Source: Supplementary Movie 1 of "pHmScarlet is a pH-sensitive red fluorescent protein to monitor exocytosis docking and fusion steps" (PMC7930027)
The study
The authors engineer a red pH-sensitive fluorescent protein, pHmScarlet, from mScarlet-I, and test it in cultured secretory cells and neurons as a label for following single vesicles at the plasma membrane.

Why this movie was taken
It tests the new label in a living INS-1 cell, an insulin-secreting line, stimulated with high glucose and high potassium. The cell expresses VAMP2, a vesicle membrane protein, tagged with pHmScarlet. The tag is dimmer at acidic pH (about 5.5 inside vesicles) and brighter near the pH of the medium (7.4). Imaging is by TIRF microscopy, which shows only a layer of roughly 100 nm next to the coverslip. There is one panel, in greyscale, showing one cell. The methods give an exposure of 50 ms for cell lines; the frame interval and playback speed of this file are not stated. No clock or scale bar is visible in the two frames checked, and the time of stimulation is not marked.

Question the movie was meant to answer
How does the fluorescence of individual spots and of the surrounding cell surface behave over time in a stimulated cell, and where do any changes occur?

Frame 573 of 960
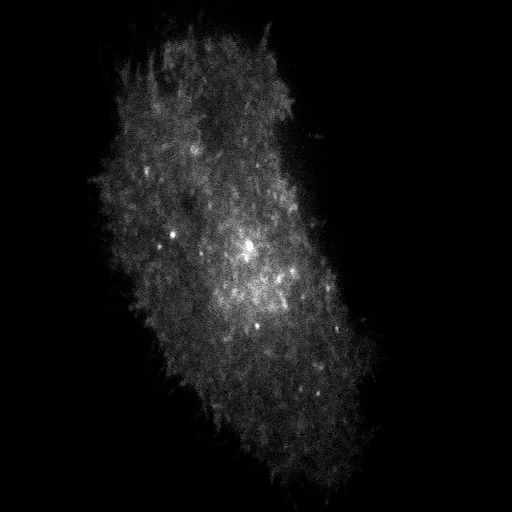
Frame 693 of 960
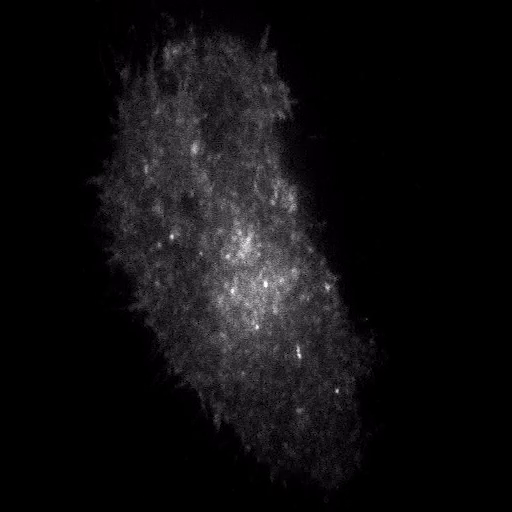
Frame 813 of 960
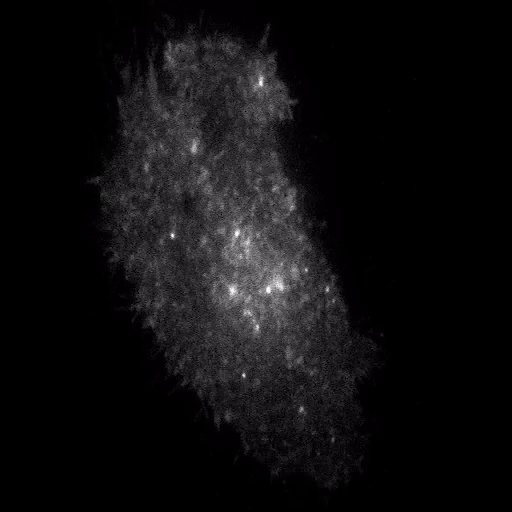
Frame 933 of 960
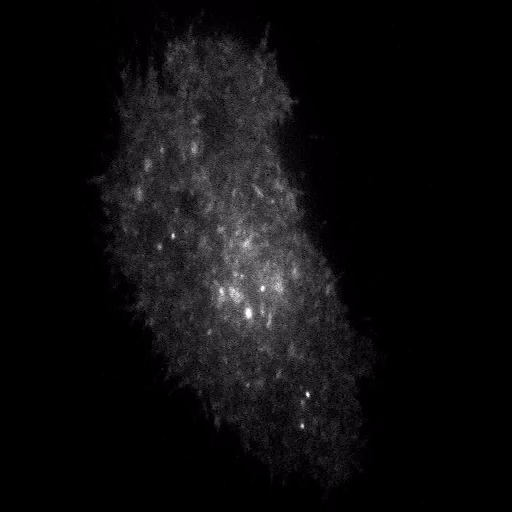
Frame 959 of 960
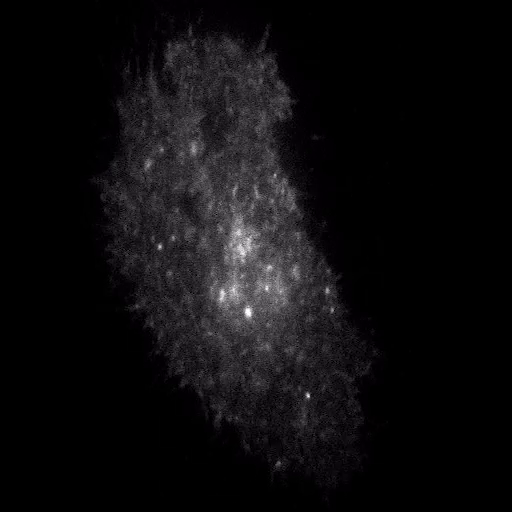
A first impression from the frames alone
A VAMP2 spot goes dark and relights at the same place, beside a partner that stays lit. Seen: a small spot beside the retained one is present in the sheets at 573-712, absent at 740-767, present at 794, absent at 813-904, and present again at 931-959, each time at nearly the same distance and direction from its partner. At 959 the partner has dimmed and this spot is the brighter one. The notes mention only the last exchange, around 946. Known: the tag brightens or dims with lumenal pH, and TIRF signal also depends on depth. Inference: one anchored vesicle may neutralize and reacidify repeatedly (a flickering pore or intermittent proton pumping), or a fixed docking slot may be refilled by successive vesicles. A partner that mostly stays lit argues against a general focus change.

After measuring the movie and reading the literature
A vesicle spot dims, shifts and relights
One bright VAMP2 spot in one insulin-secreting cell dims to about a quarter to a third of its brightness and recovers four times, and in two of its three long dim spells its centre lies about a quarter of a micrometre away, which suggests movement on and off an attachment spot but does not rule out a change in acidity.

The cause of this blinking cannot be settled here: the movie has one colour, and the deciding tests (a pH-insensitive tag, acid or ammonium pulses) cannot be run on it. What follows concerns one spot in one cell.

The cycling is real. Spot B is bright from 553, dims at 721-723, partly relights at 773-779, is bright at 787-807 and 853-871, and again from about 907 to the end. All four dim spells end in relighting. Neither the partner nor the whole cell follows (correlations -0.05 and 0.03), so focus and lamp are unlikely.

Two parts of the first reader's description need correcting. The spot keeps about a quarter to a third of its amplitude. And in two of three long dim spells its centre lies 2-3 px away, about 240 nm by a by-eye match to Fig. 4a. That displaced site is near empty in five of six bright intervals, with an added spot recovered there as a control. In the sixth it holds 19 grey levels, and in the third dim spell the light is split between the sites.

Before 549 a weaker spot waits to the left, then shifts about 5 px and brightens. This looks like arrival of one carrier, though identity through the step is inferred.

I favour, at about 50%, a carrier that reversibly leaves and regains an attachment spot. The source paper reads brightening shared with the EGFP tag as approach to the membrane, and 1.2-1.5 evanescent lengths would give the loss. Against it: the fall at 857-877 is gradual, the relight at 775-779 is about 2 px off, bright levels range from 86 to 165, the dim image is elongated, and one of three localisation controls was poor. Only one of three long-spell onsets was as fast as one sample.

The reader's pH flicker (about 25%) fits the amplitude (lumen about pH 6.6-6.7) and the gradual fall, and a missing cloud does not exclude it. It does not by itself explain the shift. Refilling (about 18%) fits the unequal plateaus.

No repeat was verified; the survey of both movies was unreliable.

The paper plots docking followed by fusion (Fig. 5) and does not describe this in what I read, although Fig. 4a appears to include B as an unmarked smear. Undocking of insulin granules is already scored in PMC6829663, and reseal-and-reopen vesicles are known in neurons (PMC4217495). What remains new is small: repeated return of one spot to nearly one place.

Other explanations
1. Pore opening and resealing with pH change, perhaps with movement: about 25%. For: a fall to 22-31% corresponds to lumen pH about 6.6-6.7 if bright is pH 7.4; the gradual 857-877 fall; little displacement in spell 3. INS-1 kiss-and-run shows no annulus rise, so the absence of an evident cloud does not exclude it. Against: pH change alone does not shift the centre in spells 1 and 2, and one fall took a single sample.

2. Successive or alternating carriers at one slot: about 18%. For: unequal plateaus, the off-centre 775-779 relight, a diffuse image at 785. Against: bright and displaced sites exchange within a few samples, and no bright spot is seen travelling in the transition frames inspected. A carrier rising from below is not excluded.

3. A static dim neighbour uncovered when B darkens: about 5%. Against: near empty in 5 of 6 bright intervals. For: 19 levels in the sixth.

4. Focus, lamp, bleaching, compression or splicing: about 2%.

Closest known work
Nearest: PMC6829663 (passages opened). Insulin-granule TIRF study scoring docking and undocking by hand, with granules staying <25 s called visitors. Same kind of behaviour. Left as new: only that one spot returned four times to nearly one place.

PMC7930027 (source, opened): same label and cell type; docking brightening before fusion; no reversible exits in what I read.

PMC9988257 (passages opened): residents, visitors, passengers among fusing granules; not repeated undocking.

PMC4195697 (passages opened): stationary, diffusive-like and directed INS-1 granule motion within 150 nm of the membrane; no bright/dim cycling in the passages read.

PMC4217495 (passages opened): neuronal TfR-SEP vesicles reseal, reacidify and reopen at one place; nearest to the pH reading, different cell and cargo.

PMC8083903 (passages opened): INS-1 VAMP2-pHluorin kiss-and-run 15%, kiss-and-stay 5%; single events, no cycling spot in the passages read.

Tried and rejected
Fixed-circle intensity alone looked like on/off in place; it mixes movement with brightness, so free-position and two-site fits were used. Broader round-Gaussian width when dim (2.3 vs 1.9 px) was not used as evidence of depth: synthetic dim spots gave scattered widths and the broadening is along y. The recurrence survey was dropped after kymographs. The annulus trace is noisy and cannot exclude kiss-and-run. My earlier emphasis on 100 ms switching was dropped: it holds for 1 of 3 long-spell onsets.

